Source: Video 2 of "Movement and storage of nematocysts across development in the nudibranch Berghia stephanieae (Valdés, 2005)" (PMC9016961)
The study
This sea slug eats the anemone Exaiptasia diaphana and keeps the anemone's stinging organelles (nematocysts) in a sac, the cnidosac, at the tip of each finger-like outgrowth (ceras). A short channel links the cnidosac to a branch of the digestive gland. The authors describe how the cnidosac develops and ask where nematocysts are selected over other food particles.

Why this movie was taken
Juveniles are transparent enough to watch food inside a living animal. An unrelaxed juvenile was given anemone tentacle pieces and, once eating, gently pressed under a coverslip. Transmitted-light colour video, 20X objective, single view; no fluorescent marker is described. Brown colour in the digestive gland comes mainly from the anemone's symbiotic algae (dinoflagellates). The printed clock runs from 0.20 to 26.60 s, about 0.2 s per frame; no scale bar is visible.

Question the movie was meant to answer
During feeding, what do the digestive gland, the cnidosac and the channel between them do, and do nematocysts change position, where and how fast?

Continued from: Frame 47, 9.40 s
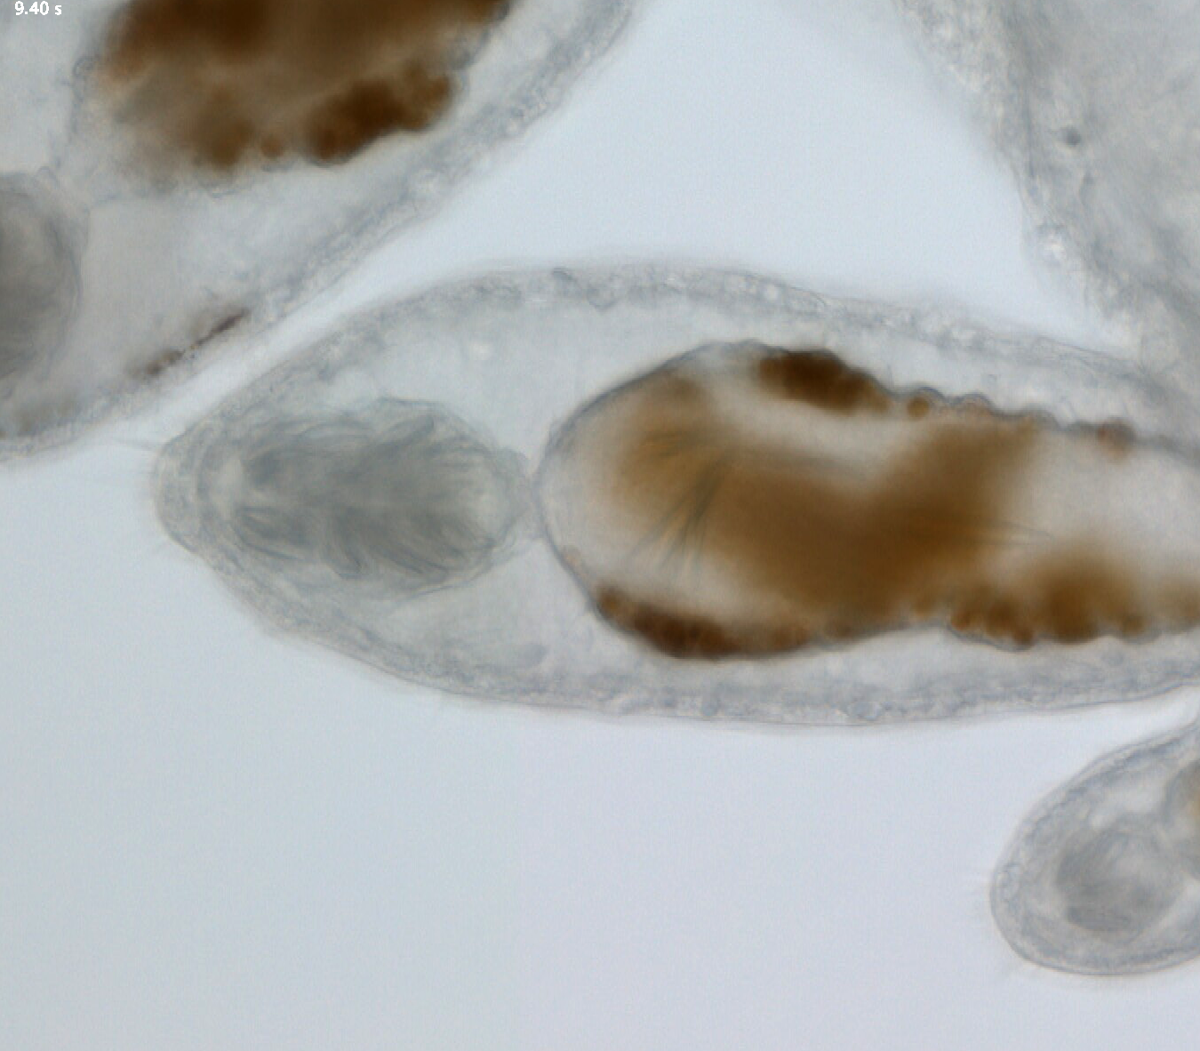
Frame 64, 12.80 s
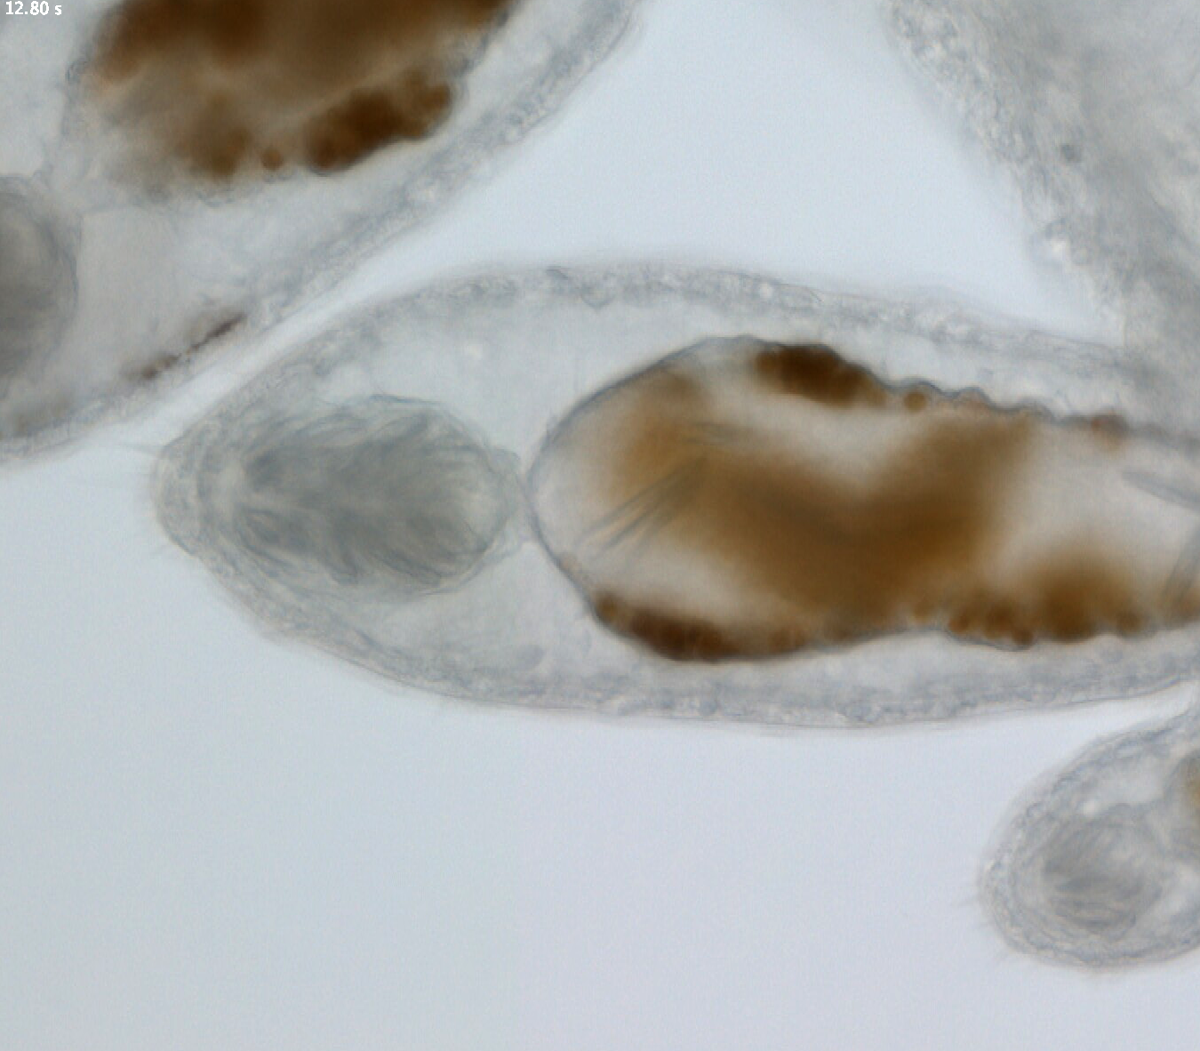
The distal gland goes from slow stirring to a new tipward inflow, this time bringing more capsules with it. Until about 12.2 s the wall is almost still, and the fan of nematocysts keeps turning gradually, its free ends swinging toward the blind end. By 12.8 s the fan lies flatter and closer to the neck, the gland's end has edged toward the cnidosac, and at least two stout capsules have appeared in the clearer lumen at the basal edge of the view. The nearly horizontal capsule is lost from sight, probably carried into the algal mass or out of focus.

Together these fit fluid arriving from the base, perhaps driven by contraction outside the view. Neighbouring tissues also shift, so body movement may help, but the ceras tip stays put. The algal mass barely moves.

The fan now points roughly toward the neck, yet no capsule visibly enters and the cnidosac's packing is unchanged. Proximity and rough alignment still do not secure passage.

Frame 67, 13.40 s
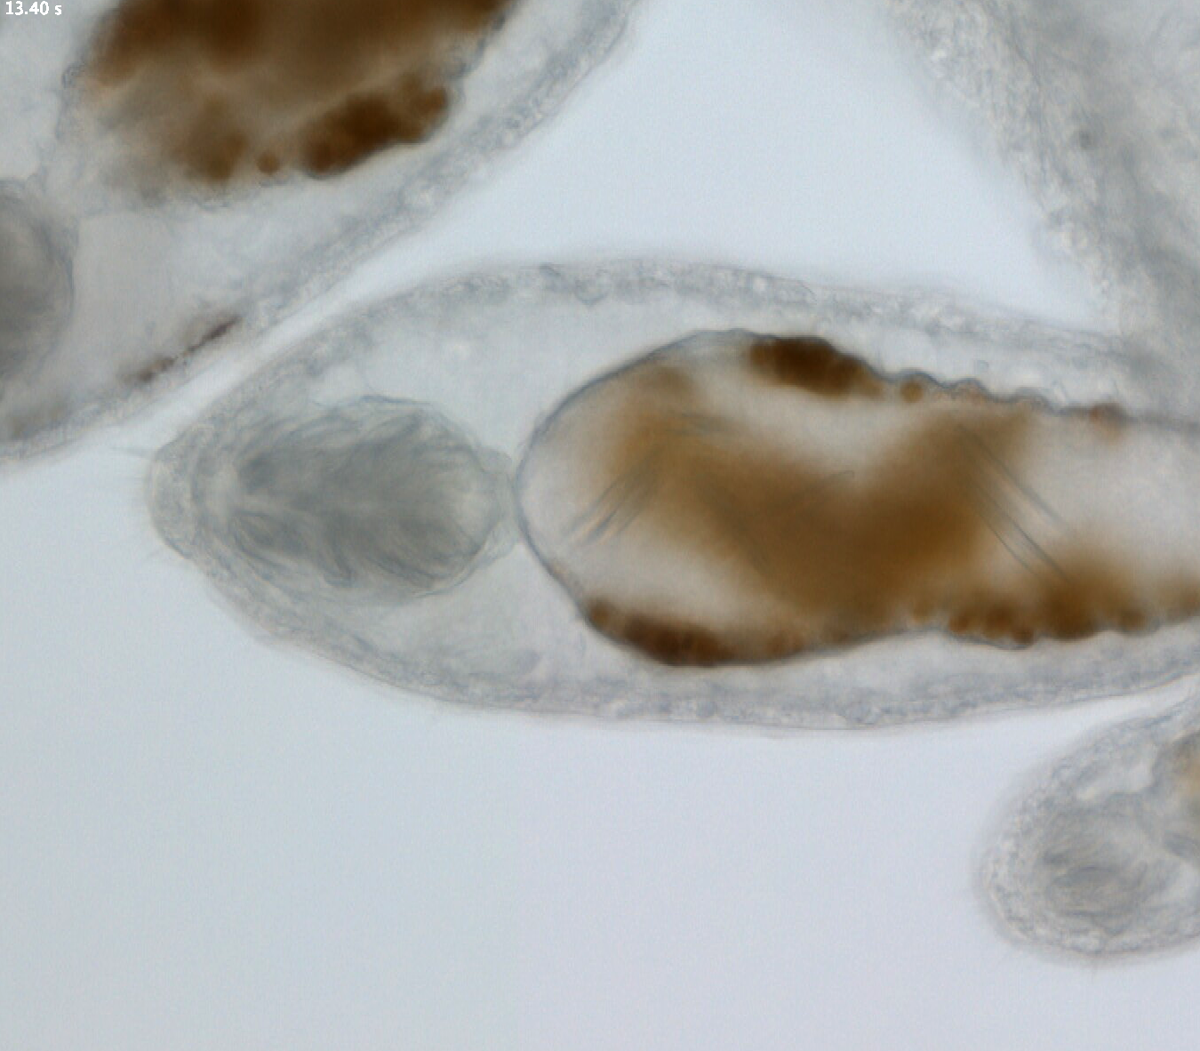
The distal gland is receiving a brisk pulse of fluid from the base. The two stout nematocysts sweep tipward together, covering about one visible capsule length in 0.6 s. They move fastest until 13.2 s, then slow as their leading ends overlap the basal edge of the algal mass. They also swing from different tilts into near-parallel slants, as expected in a shared, uneven flow.

The gland bulges slightly, its opposite walls moving apart and its blind end advancing toward the cnidosac, so it is being filled, not squeezing locally. This inflow is faster than the earlier refill and about matches the initial backflow, which favours active contraction nearer the base, out of view, over recoil alone. The slowing could reflect rising pressure in the closed sac or drag from the cohesive food.

The older fan moves only slightly tipward, and the ceras tip shifts a little too. No capsule visibly enters the neck, so even this stronger pulse appears to deliver nematocysts only to the distal gland.

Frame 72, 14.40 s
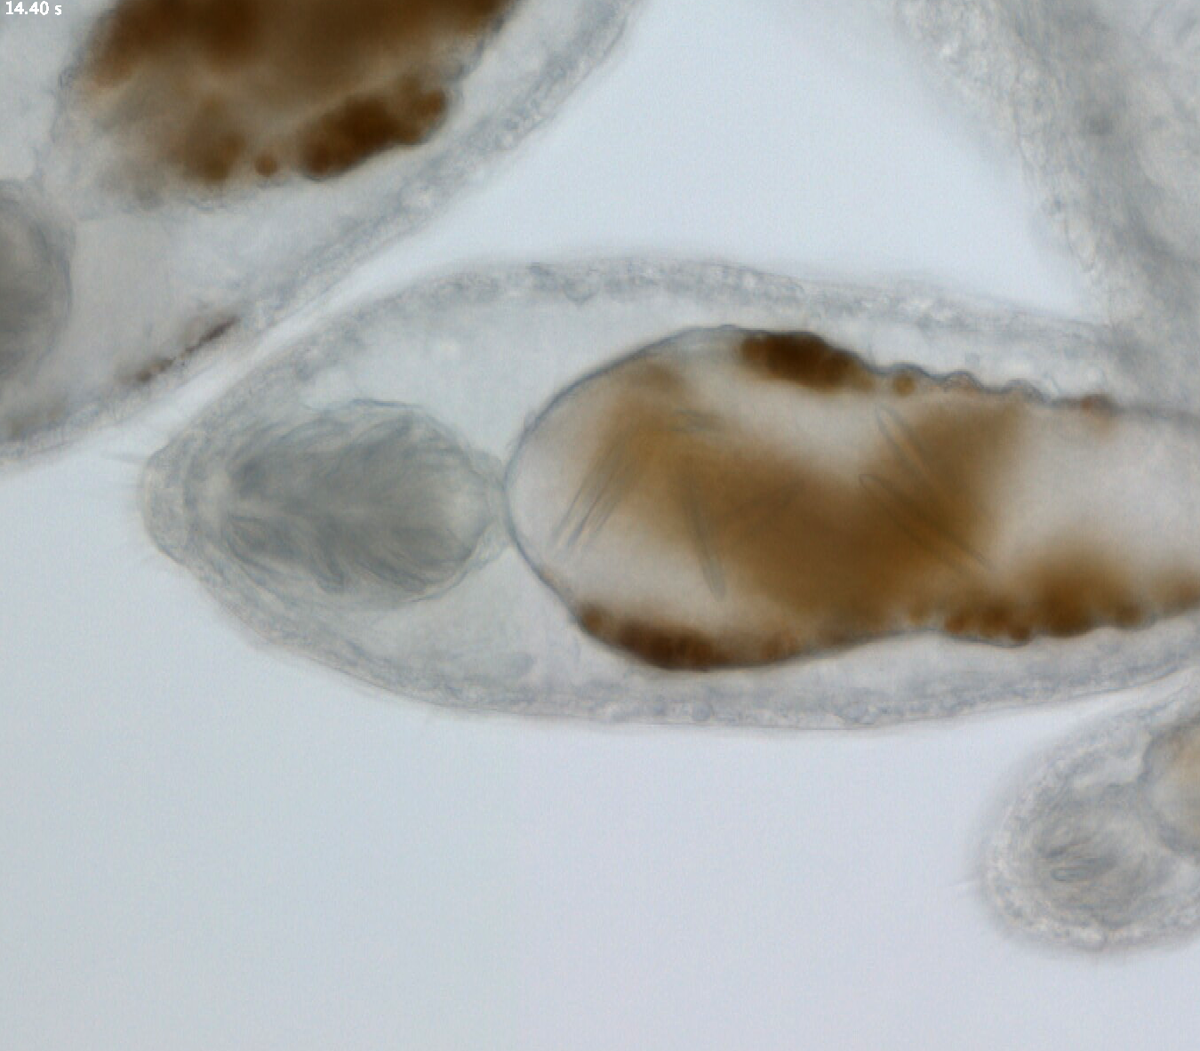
The distal gland is finishing its fill: the inflow pulse dies away and becomes slower turning of nematocysts inside the closed end. The two stout capsules advance about another half visible length into the basal part of the algal mass, covering over a third of that in the first 0.2 s and then slowing. The gland's end and wall clumps also shift tipward, but the cnidosac and ceras tip move nearly as far, so much of that shift is the whole tip extending, probably under fluid pressure.

Nearer the neck, another nematocyst turns about 25° more upright as its lower end swings into the clear pocket, and the older fan also steepens. The fan has therefore lost some of its aim at the neck, so its earlier alignment looks like a passing effect of flow. The algal mass now moves slightly, suggesting it yields to a stronger pulse.

In the small neighbouring ceras, the gland end also advances toward its cnidosac, hinting at shared pressure or body movement. Still no capsule visibly enters the channel.

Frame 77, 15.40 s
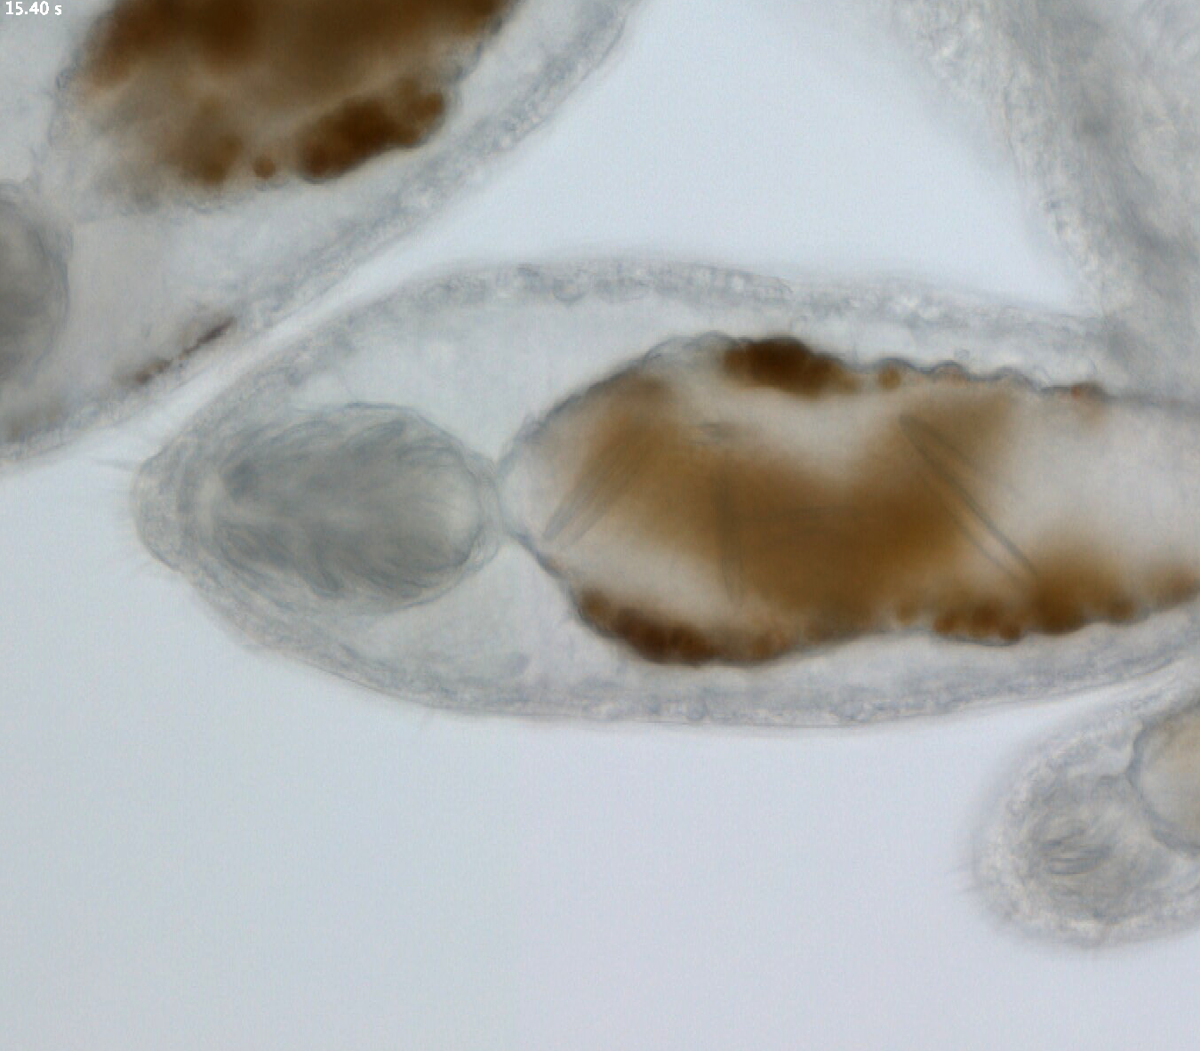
The distal gland passes from filling into a new contraction, and this time its blind end is drawn into a cone against the neck instead of pulling away. Until about 15.0 s, the last inflow carries the nematocysts slightly tipward along with the gland wall, cnidosac and ceras tip. Flow then reverses: between 15.2 and 15.4 s one of the two stout capsules slides baseward and the upright capsule follows, while the rounded end narrows and its wall crumples. Muscle probably shortens around the circumference, driving fluid back toward the open base.

The older fan behaves differently. Its free ends stay close to the tapering end while the other capsules retreat, perhaps sheltered in the cone or held by the algal mass, which still keeps roughly its place. This geometry could favour delivery by pressing capsules toward the channel, but that is a guess: none visibly enters, and the cnidosac's packing is unchanged.

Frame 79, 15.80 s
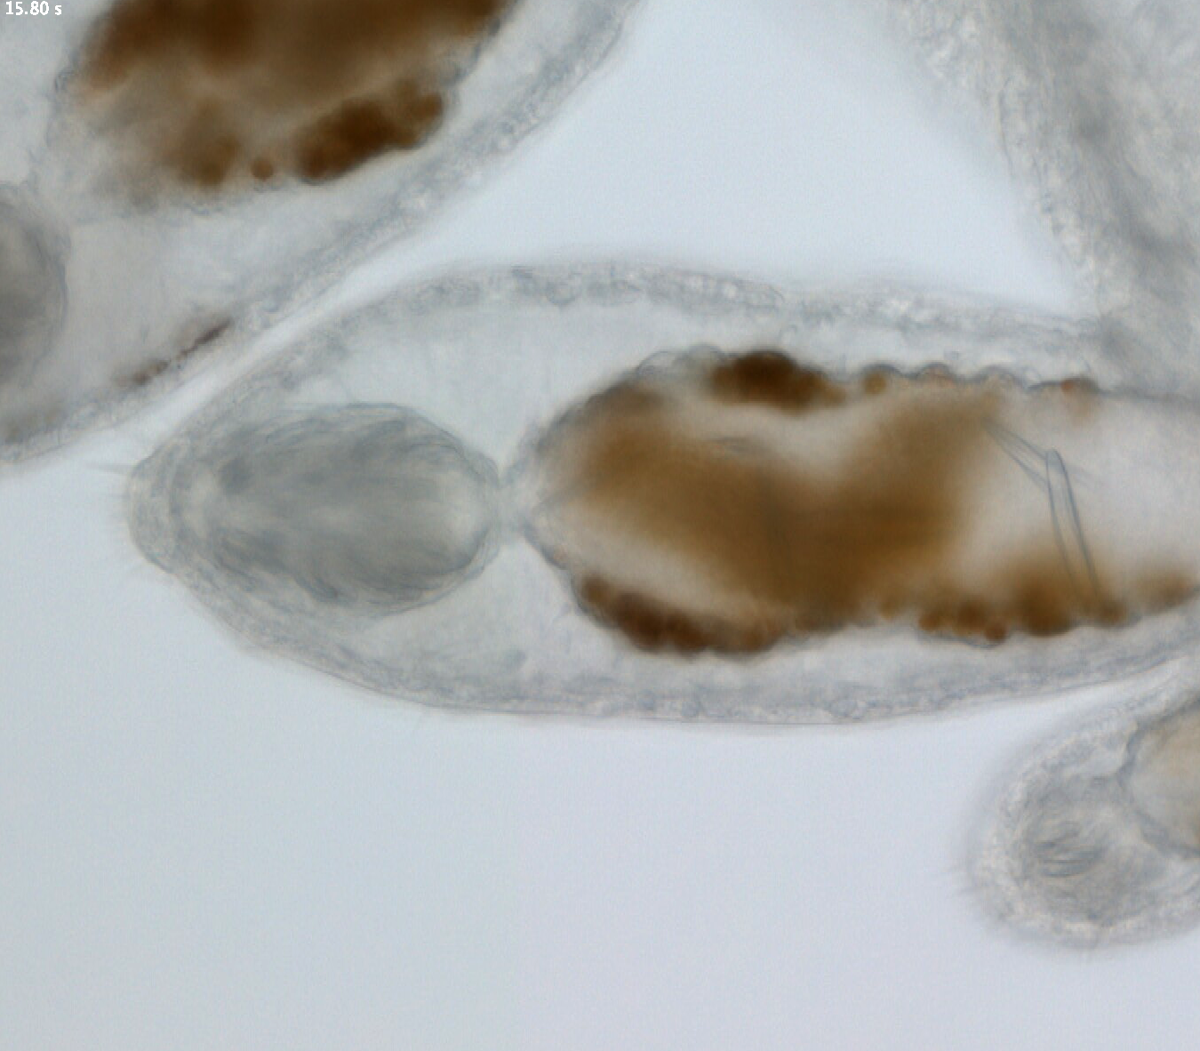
The contracting gland now delivers nematocysts: its distal end squeezes into a cone, the channel opens and the cnidosac begins to swell. At 15.6 s a capsule from the older fan lies lengthwise through the neck, its leading end already inside the cnidosac's base. By 15.8 s it has passed through, and a slender outline lies free in the cnidosac's lumen a short way beyond the neck. That is roughly one capsule length in 0.2 s, about five lengths per second. A second capsule now points into the neck, and the rest of the fan has gone from the gland's end, perhaps into the algal mass.

Over the same 0.4 s the cnidosac widens by about 3% and lengthens by about 5%, and its packed store spreads. In the first contraction, near 2-3 s, it did not swell, so the channel was probably shut then and is open now. In related aeolids a strong muscular sphincter rings this entrance (PMC9670572); one here could explain the difference, but none is visible.

The wall keeps drawing inward while the stout capsules retreat baseward, so one contraction drives flow both ways. No brown food visibly enters, but algae were not clearly pressed against the channel, so selection there remains unproven.

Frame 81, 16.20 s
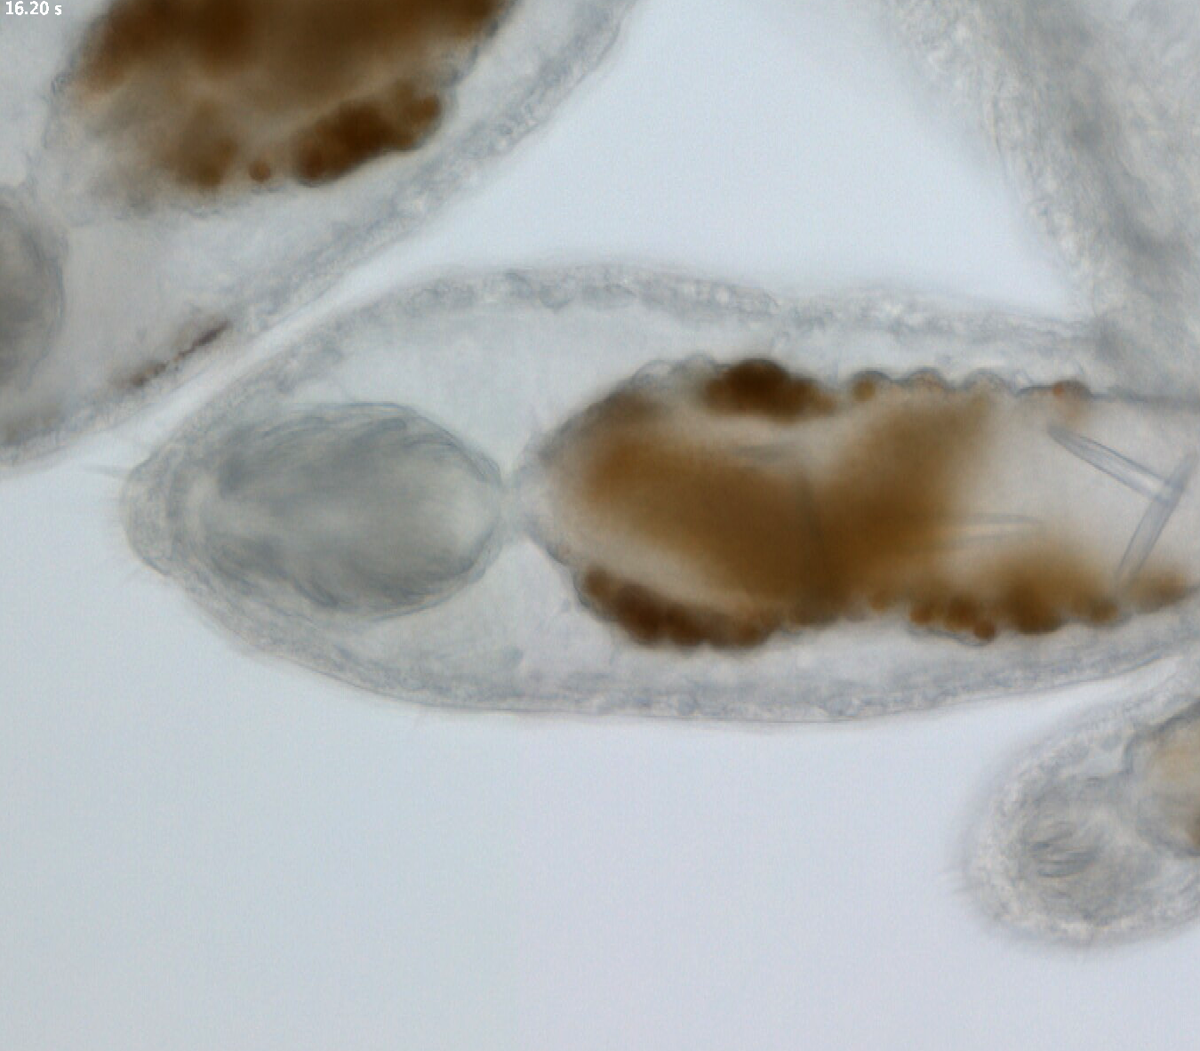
The gland's squeeze carries probably a second nematocyst into the cnidosac, then delivery stops while the cnidosac keeps swelling. The capsule pointing into the neck at 15.8 s is gone by 16.0 s, when a slender outline lies in the cnidosac just beyond its base. By 16.2 s that outline has left the base too, and a faint one appears far toward the tip, so new arrivals are probably swept deep into the lumen rather than caught at the entrance. The cnidosac is now about 8% wider and 8% longer than at 15.2 s, and its lumen has cleared. Fluid entering with the capsules and spreading the store is the simplest explanation.

The same contraction drives backflow. The two stout nematocysts retreat, faster after 16.0 s; one swings past upright, its mid-lumen end travelling nearly a full length in 0.4 s while its end beside the wall lags, as expected in flow slowed near a wall. Another slender capsule is drawn partly out of the algal mass, which mostly stays put. The gland's wall clumps shift a little tipward with the ceras tip, so whole-ceras movement does not explain the retreat.

At 16.2 s nothing is visible in the neck, and no brown food has visibly crossed. The channel may be closing again, or no aligned capsule is left to enter.

